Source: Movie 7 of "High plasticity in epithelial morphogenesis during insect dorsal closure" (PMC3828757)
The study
In dorsal closure, the embryo's epidermal flanks meet at the dorsal midline and replace the extraembryonic tissue covering the yolk. Tribolium normally has two such tissues, amnion and serosa. The authors compare wild type with embryos given parental RNAi against Tc-zen1, which removes serosal identity and leaves the amnion as the only extraembryonic tissue.

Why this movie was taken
To follow individual amniotic nuclei in a Tc-zen1 RNAi embryo. All nuclei carry GFP (white). Coloured circles and tracks were added by the authors, one colour per tracked nucleus. Single dorsal view, anterior left; maximum-intensity projection (50 µm stack, 5 µm steps), 25 °C. Frames are 5 min apart for the first 530 min of the recording, then 10 min. The clock is in minutes; its zero point is not stated. The vitelline membrane autofluoresces. Scale bar 100 µm.

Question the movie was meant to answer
How do amniotic nuclei move, relative to one another and to the embryo, during dorsal closure without a serosa?

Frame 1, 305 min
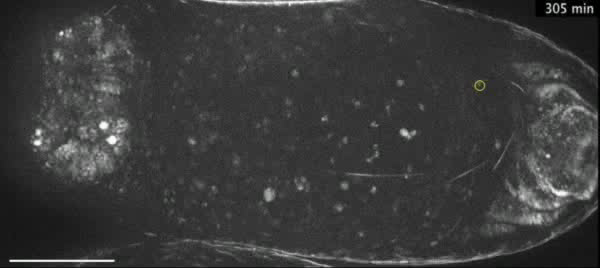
The amnion here probably has to do alone what two tissues normally share. A beetle embryo entering late embryogenesis lies with its back open over the yolk, and its epidermal flanks must grow dorsally and meet. In wild-type *Tribolium*, the serosa envelops egg, yolk and embryo, while the amnion wraps the embryo and does not cover the yolk (PMC4786423). Later the membranes rupture and the serosa contracts and draws both back, compacting into a dorsal organ that sinks into the yolk as the flanks advance. Tc-zen1 RNAi removes serosal identity, and the amnion alone then covers the dorsal yolk (PMC4786423). Tracking its nuclei tests whether the sheet moves as a unit, converges or shears, and whether it moves with the embryo or independently of it.

At 305 min the back is still wide open. Dense embryonic tissue is confined to the two ends, the head anteriorly and the abdomen curving around the posterior pole, where curved bands are probably segments. Between them lies yolk with sparse, faint nuclei, as expected under a stretched squamous epithelium. No epidermal edge is evident along the flanks. The larger, irregular bright bodies may be yolk nuclei, yolk globules or dying cells, since the projection merges depths. The single tracked nucleus lies just anterior to the abdomen; its motion cannot yet be judged.

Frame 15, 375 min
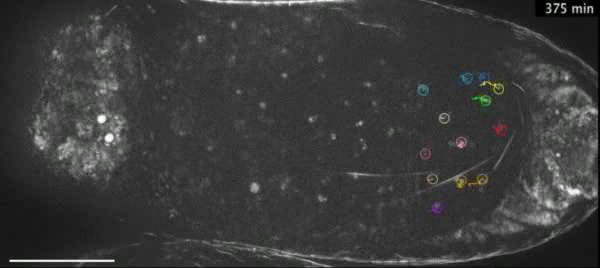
The amnion in front of the abdomen is sliding posteriorly, but not as a rigid sheet. The first tracked nucleus moved about 18 µm toward the abdomen in 70 min, and one on the opposite side about 13 µm in 45 min. That second nucleus left its slower neighbour behind, so their spacing more than doubled; a tracked nucleus nearer the midline barely moved. The sheet is therefore probably stretching along its length, most strongly near the embryo.

The abdomen is a plausible source of this pull: a bright body within it shifted posteriorly about 9 µm, roughly 4 µm of it in the last 5 min. If the amnion is continuous with its margin, a retracting abdomen would drag the nearest cells first. The amnion could also be the mover: in another Tc-zen1 RNAi embryo, filmed from the side by the same authors, a yolk-filled bulge at the posterior end of the dorsal yolk slides tailward over the abdomen. Bright bodies over the central yolk instead drifted roughly 10–15 µm anteriorly, suggesting a separate yolk flow or divergence within the sheet. Along one flank, banded tissue now reaches farther forward, but the back remains open. The growing number of tracks reflects annotation, not cell division.

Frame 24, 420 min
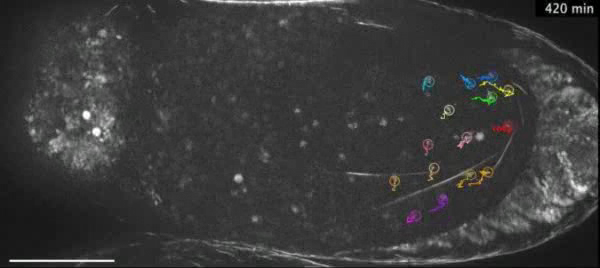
The posterior amnion is now moving largely as a connected sheet. Its tracked nuclei shifted roughly 1–10 µm toward the abdomen, and neighbours mostly kept their order, so there is no sign of intercalation. Most of this advance came before 405 min, in small shared steps at about 390 and 400; another at 410–415 was partly lost again by 420. This suggests an intermittent pull or contraction on an elastic sheet. The pair that separated earlier has drawn slightly closer, so its local stretching was not sustained.

The sheet has also begun to narrow. Nuclei near the more visible flank moved 8–11 µm toward the midline, while those nearest the opposite flank held still or moved up to 5 µm the other way, so the span between the two sides shrank by about 8 µm. The central yolk body drifted the same way as the first group, so a slight roll is probably superimposed. Roll alone cannot explain it: in the authors' flank-tracked version of this recording, the epidermal margins beside the abdomen moved inward about 5 µm on both sides.

The central body moved about 15 µm anteriorly, and paired bright bodies in the head moved about 12 µm the same way. The two ends are therefore drawing apart, and the dorsal region between them is probably under lengthwise tension. The back remains open.

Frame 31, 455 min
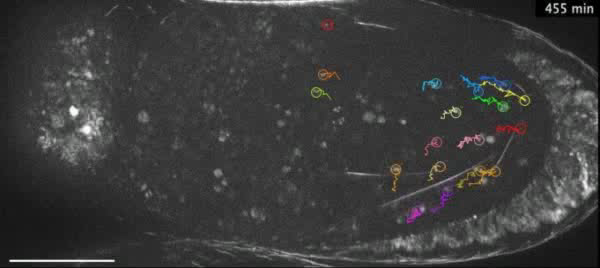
The amnion is now pulling apart lengthwise while its posterior part narrows toward the midline. Posterior nuclei moved up to 15 µm toward the abdomen, and the abdominal margin retreated about as far. This supports a mechanical link, although it does not show which tissue pulls. Two newly tracked nuclei over the mid-yolk instead moved about 14 µm toward the head in 30 min, favouring divergence within the sheet over yolk flow alone. The gap from them to the nearest posterior nuclei widened by roughly 20 µm, probably by cell stretching. Shared tailward steps at 425, 440 and 455 min coincide with headward steps of the head, so one mechanical cycle probably loads both ends.

Posterior nuclei near one flank moved inward mostly 2–9 µm; on the other side one moved about 10 µm inward and the rest little. Lengthwise tension narrowing an elastic sheet, active contraction, or advancing flanks could cause this. Banded tissue reaches forward along one flank only, but beside the abdomen both epidermal margins, followed in the authors' flank-tracked version of this recording, slid 12–19 µm tailward and 6–8 µm inward with the amnion. The egg tapers there, so true flank closure remains unproven. The mid-yolk pair drifted outward, so convergence is confined to the posterior for now.

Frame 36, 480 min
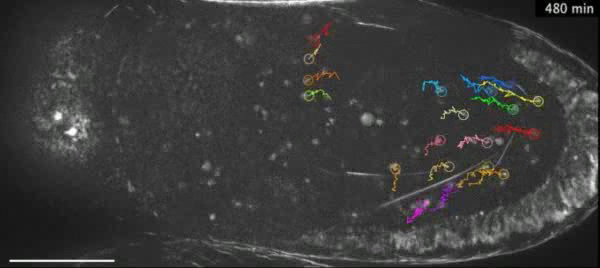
The dorsal tissue is being drawn toward both poles in matched steps. Head bodies, mid-yolk nuclei and the nuclei nearest the abdomen barely moved between 455 and 460 min, stepped poleward by 465, paused for 10 min, then stepped again by 480. The head moved about 14 µm anteriorly and the mid-yolk nuclei about 8–14 µm, against about 13 µm posteriorly near the abdomen. Such synchrony suggests a shared rhythmic pull, perhaps muscular or yolk-borne, rather than each cell crawling independently. Pulsatile, peristaltic behaviour of the insect amnion during dorsal closure is known, and may originate in the embryo (PMC9574626). The large body over the central yolk stayed nearly still, so stretch is concentrated between the mid-yolk nuclei and the posterior group, whose gap grew by about 20 µm.

Convergence has now reached the mid-yolk, so its earlier outward drift did not last. There, the nucleus nearest the flank moved inward about 14 µm and those nearer the midline only 4–5 µm, so the row is compressing across the egg without changing order. A nucleus near the opposite flank also moved inward. This fits lengthwise stretch with narrowing, although active contraction remains possible. Banded tissue reaches farther forward along one flank only; the back remains open.

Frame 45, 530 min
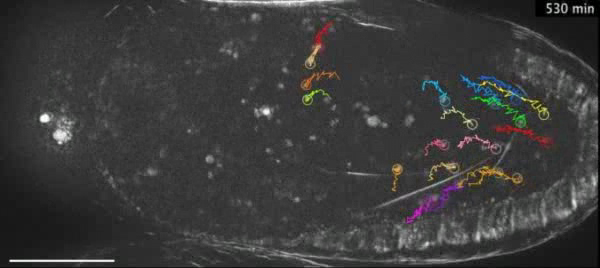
The posterior amnion is still being drawn toward the abdomen while it narrows across the egg. Nuclei nearest the abdomen advanced about 6–13 µm, and the abdominal margin retreated by a similar distance. The motion ratchets: nuclei slipped back around 485 min, stepped by 495 and again at 510, then partly recoiled. Together with the steps since 425 min this makes a rhythm of roughly 10–15 min. The head springs back at 485 and steps forward at 495 with the amnion, so the cycle spans the whole dorsal side. This fits an elastic system under intermittent pull, though it does not identify the motor.

Posterior nuclei on one side moved 9–13 µm toward the midline, while those opposite moved only 0–4 µm the same way. The gap between them therefore shrank by about 9 µm, with a sideways drift or slight roll superimposed. Beside the abdomen the epidermal margins also moved inward on both sides, about 6 and 13 µm in the authors' flank-tracked version, so embryo and amnion narrow together there.

Mid-yolk nuclei made almost no net anterior progress, yet the bright head bodies moved 10–13 µm farther forward. Stretch has probably shifted into the dorsal tissue behind the head. The surrounding head tissue also faded, probably as it bent around the anterior pole. The back remains open.

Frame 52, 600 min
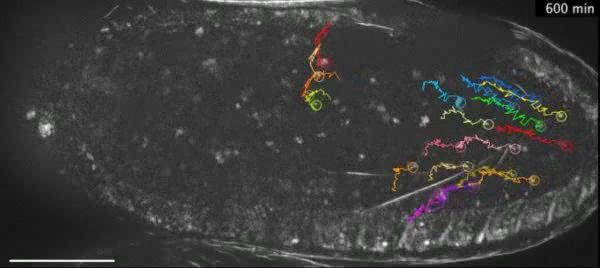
Both embryonic flanks are now advancing around the yolk, the first clear sign of bilateral dorsal movement along the trunk. Tissue dense with nuclei extends nearly to the head along one side, where leading epidermal nuclei, followed in the authors' flank-tracked version, moved about 18–33 µm inward since 530 min; a thinner band has appeared on the other side from 540 min. A roll would not bring in both sides. Most bright bodies deeper in the segmented flank moved only a few µm dorsally, so the flank is probably widening as its edge advances, although the steep side of the egg also hides such motion.

The amnion narrows most beside this new tissue. Mid-yolk nuclei nearest the flank moved inward about 12–15 µm, the one nearest the midline about 5 µm. They also reversed, moving roughly 8 µm posteriorly, so the divide between headward and tailward movement has shifted anteriorly.

Posterior nuclei advanced together by 14–18 µm, mostly by 570 min, then slowed. They kept their order and barely converged, while the abdomen withdrew around the posterior pole. Head bodies moved about 14 µm the other way, so lengthwise stretch continues. Flank advance, amniotic contraction or both could drive the narrowing; the back remains open.

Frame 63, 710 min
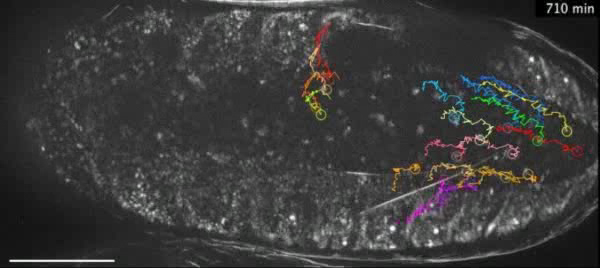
The flanks are now advancing at their fastest over the yolk from both sides, and the amnion is being compressed across the egg. Leading epidermal nuclei, followed in the authors' flank-tracked version, moved roughly 30–50 µm inward along both sides (up to about 0.45 µm/min), and dense tissue joins around the head, leaving a narrower, horseshoe-bordered opening. Bright bodies behind the edges also moved dorsally on both sides, about 8–25 µm, so roll alone cannot explain the narrowing.

The epidermis gains on the amnion. Beside the mid-yolk the margin moved about 36 µm while the outermost tracked amniotic nucleus moved about 15 and the inner ones 9–13, so the strip between margin and nucleus shrank from about 32 to 12 µm. Amnion next to the epidermis is therefore compacting, being internalised or being covered.

The amnion's main motion has turned from lengthwise to sideways. Posterior nuclei nearer the less-covered flank moved about 13–20 µm toward the midline, many mostly after 650 min, while those opposite shifted little. Several slipped 3–8 µm anteriorly, mostly from about 700 min, yet one near the abdomen continued about 10 µm posteriorly. Such uneven motion suggests a deforming sheet whose lengthwise pull has partly relaxed. Epidermal spreading and amniotic contraction probably cooperate, but the tracks cannot separate them. The back remains open.

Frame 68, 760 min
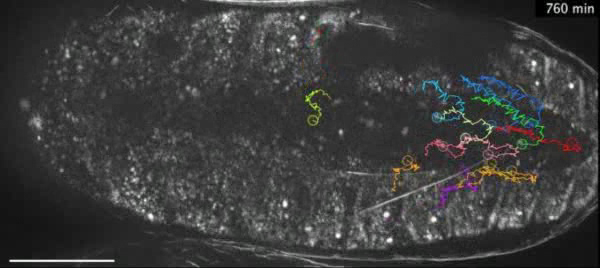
The amnion has reversed direction, and its posterior part is now moving headward partly independently of the embryo. Most posterior nuclei travelled about 14–23 µm anteriorly, with many making their largest steps after 740 min. Bright bodies in the adjacent segmented flank moved only about 4–8 µm that way, and those beside the abdomen did not follow. The abdomen is therefore not simply pushing the sheet forward. Active amniotic contraction or elastic recoil from the earlier stretch are plausible causes.

The sheet is shortening lengthwise between the posterior and mid-yolk groups, whose gap shrank by roughly 9 µm. The nucleus nearest the abdomen lagged, so stretch remains at the rear.

Both flanks continue closing in. Bodies in one flank moved 11–14 µm dorsally and those in the opposite anterior flank about 17 µm, and a dense row of nuclei has become conspicuous in the previously uncovered mid-trunk, probably the opposite epidermal margin. Mid-yolk nuclei keep converging. Several tracks near these margins ended, perhaps because the nuclei were obscured or covered, which does not establish cell death. A narrower opening remains.

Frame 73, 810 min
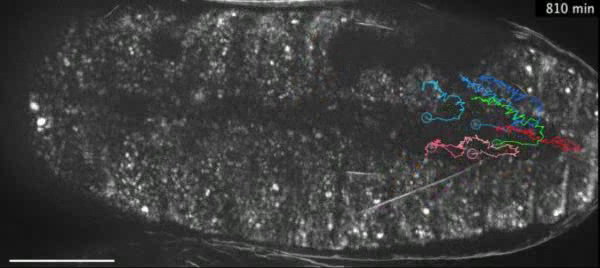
The flanks are now nearly meeting over the anterior trunk, while the remaining amnion shortens lengthwise and moves toward the head. Posterior nuclei closer to the abdomen travelled about 15–24 µm anteriorly, those ahead of them only 9–10 µm, so spacing along the sheet shrank by up to about 15 µm. Bright bodies in the adjacent flank advanced only about 6–9 µm, and those nearest the abdomen hardly at all, so the rear amnion continues to outpace the embryo. No slip-back appears, which would fit sustained contraction or recoil; frames are now 10 min apart, however, too coarse to follow the earlier rhythm of 10–15 min.

Epidermal advance continues but is slowing: leading nuclei moved about 9–18 µm dorsally in 50 min, against up to 0.45 µm/min before 710 min. Densely nucleated tissue leaves only a narrow strip along the anterior and middle back. Nuclei beside the advancing margins disappeared from tracking first, and an inner one converged about 13 µm before its track ended. Overgrowth by epidermis or sinking of the compacting amnion is likely, but this projection cannot distinguish them. Posteriorly the back remains open.

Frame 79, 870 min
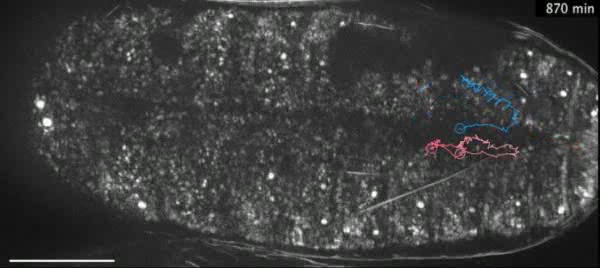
The last exposed amnion is gathering into a compact posterior patch as the epidermis closes around it. The two trailing tracked nuclei moved about 12–15 µm headward, one slowing after 830 min and the other continuing to the end, while the leading pair moved at most a few µm. On one side, the spacing fell from about 39 to 27 µm, and the gap across the egg narrowed by roughly 6 µm. The sheet is therefore piling up against a nearly fixed front, and not migrating as a unit.

Flank bodies advanced another 3–9 µm dorsally, and leading epidermal nuclei up to about 12 µm, leaving only a faint seam anteriorly and a narrow posterior gap. Head bodies moved 5–6 µm tailward, reversing their earlier drift, so the lengthwise stretch is relaxing at both ends.

Three rear tracks ended between 830 and 860 min, then a leading one by 870. Closure from the rear could be covering these nuclei, or the compacting amnion could be sinking into the yolk; cell death is not shown.

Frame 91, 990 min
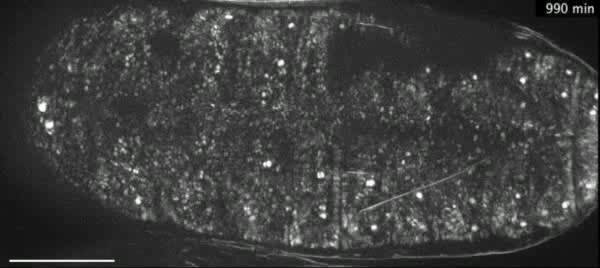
Dorsal closure is finishing: the epidermis has nearly sealed the back and the last trackable amnion is lost from view. The two remaining nuclei on one side stayed about 27 µm apart until the rear one's track ended between 940 and 950 min. The front one shifted only about 3 µm before its track ended by 990 min. The nucleus across from them was gone by 890 min. In-plane compaction had therefore stopped here before these cells disappeared. There is no simple order of loss: on this side the rear nucleus went first, but on the other side the leading one had already gone before the trailing one.

The epidermis kept moving. Bodies in the segmented flank advanced about 5–8 µm dorsally over 120 min, leading nuclei there up to about 12 µm, and bodies opposite about 5 µm, slower than before. Small nuclei now bridge much of the midline, leaving a faint, darker posterior seam.

Nuclei that vanish nearly in place probably sink into the yolk beneath closing flanks. An amniotic dorsal organ is known to form even without a serosa (PMC4786423), which makes this plausible, but that structure was described more anteriorly. Simple overgrowth remains possible in this projection, and cell death is not shown.

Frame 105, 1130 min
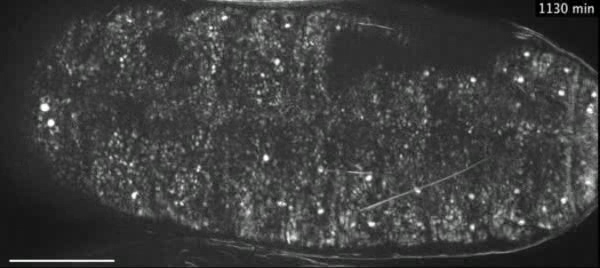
Dorsal closure is winding down, and the system is now mostly joining and settling epidermis that already covers the back. Bodies in the segmented flank moved only about 2–5 µm dorsally in 140 min, roughly half their previous rate. The opposite margin advanced about 2–3 µm posteriorly, but anterior bodies on that side shifted headward about 3–4 µm with almost no dorsal gain. The residual movement is therefore partly a small sideways slide or roll beneath the stationary vitelline membrane.

Small nuclei now fill more of the posterior seam, and toward the abdomen a line of them crosses the former gap. In the authors' flank-tracked version of this recording, leading nuclei from the two sides come together over part of the anterior trunk during this interval, while a posterior trunk pair closes from about 20 to 10 µm. The front of the seam thus meets before the posterior trunk, although nuclei alone cannot show whether cell junctions have sealed. The large dark area beside the posterior trunk is unchanged and lies lateral to the seam, so it is probably tissue outside the imaged depth, not unclosed back.

Tracking of the amnion stopped before this interval, so the fate of its nuclei cannot be read here.

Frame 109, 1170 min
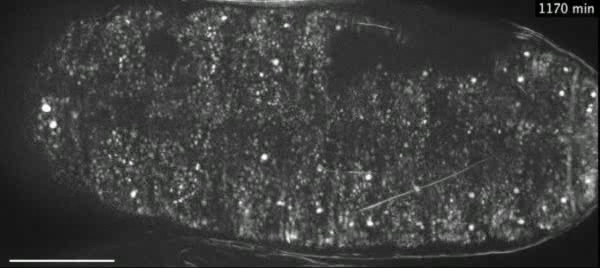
The closed back is now essentially stationary, so dorsal closure as a tissue movement appears to be over. Over 40 min, most bright bodies in the trunk flanks shifted by no more than about 2 µm, with no consistent dorsal direction, and those in the abdomen hardly moved. The paired head bodies moved about 1–3 µm, a small settling of the anterior end. Small nuclei still span the midline and no gap reopens, so the epidermal cover is mechanically stable, although junctional sealing cannot be seen with a nuclear marker.

What remains is brief, local movement. Nuclei in one anterior flank are smeared lengthwise at 1140 min, and the head bodies are smeared or doubled at 1160 min, with part of the flank behind them, while posterior nuclei stay sharp; these regions then return almost to place. Tissue moving while the stack was acquired would do this. Early muscle twitches are a plausible cause, since they follow membrane withdrawal as a landmark of *Tribolium* embryogenesis (PMC4786423), though muscle is not labelled.

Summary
During dorsal closure, epidermal flanks replace the extraembryonic tissue over the yolk. Here the amnion, presumably the only such tissue after Tc-zen1 RNAi, deformed as a connected sheet. At 305 min the back was open. Until about 600 min the posterior amnion moved tailward as the abdomen withdrew around the pole, while the head moved the other way. This stretched the sheet lengthwise, and its posterior part was narrowing by 420 min. Both trunk flanks were advancing by 600 min and moved fastest before 710 min (up to about 0.45 µm/min), gaining on the amnion beside them; they then slowed. From about 700 min the posterior amnion reversed, and by 760 min it was moving headward faster than the neighbouring embryo. By 870 min its last tracked nuclei had gathered into a small posterior patch, and all tracks had ended by 990 min. The epidermis bridged most of the midline by about 1130 min and was nearly stationary at 1170 min. Epidermal advance, amniotic contraction and elastic recoil probably cooperated, but nuclear tracks cannot separate these forces.

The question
The movie answers the question partly: the paths are clear, the causes are not. Amniotic nuclei mostly kept their neighbours but changed spacing, without evident intercalation. They diverged lengthwise (375–480 min), converged on the midline (420–760 min; the outermost mid-yolk nucleus moved nearly 50 µm by 710 min), then bunched lengthwise (760–870 min). Relative to the embryo, posterior nuclei first moved tailward with the abdomen, then headward faster than the flanks and abdomen (760–810 min). Across the egg, the epidermal margin moved farther than the adjacent amnion (about 36 against 15 µm, 600–710 min). Inward motion was uneven between sides. The anterior amnion was not tracked, and the final depth and fate of the nuclei are hidden. In the authors' wild-type recording a dense serosal patch shrinks and vanishes over the mid-back while the flanks close, and a last faint strip again lies posteriorly; one embryo of each kind cannot isolate the effect of lacking a serosa. Other work found that the amnion alone withdraws slowly, ruffling into folds without F-actin enrichment (PMC4786423).

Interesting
1. Poleward movement came in shared steps every 10–15 min with partial recoil (425–510 min), head and amnion stepping together. This could mean a pulsed pull from the embryo or yolk; pulsatile behaviour of the insect amnion is known (PMC9574626). The steps are fairly certain, the motor is not. Later motion (760–810 min) looks smooth, but frames 10 min apart could hide such a rhythm. Faster imaging of myosin, membranes and yolk throughout would test this.

2. The rear amnion reversed and outpaced the embryo. It may store elastic strain while stretched, or switch on contraction, perhaps toward an amniotic dorsal organ like that known to form anteriorly without a serosa (PMC4786423). Confidence in the reversal is high, in any cause low. Laser cuts before and after about 700 min would compare tension, and acute myosin inhibition would test active contraction.

3. Nuclei beside the advancing margins were generally lost first, and the last ones disappeared nearly in place after bunching against an almost fixed front, without a single front-to-rear order. This suggests internalisation beneath the closing flanks, but overgrowth or death remains possible. Confidence is moderate that loss is local rather than by migration out of view, and low for fate. Deeper light-sheet imaging with an amnion marker and a caspase reporter would distinguish these.

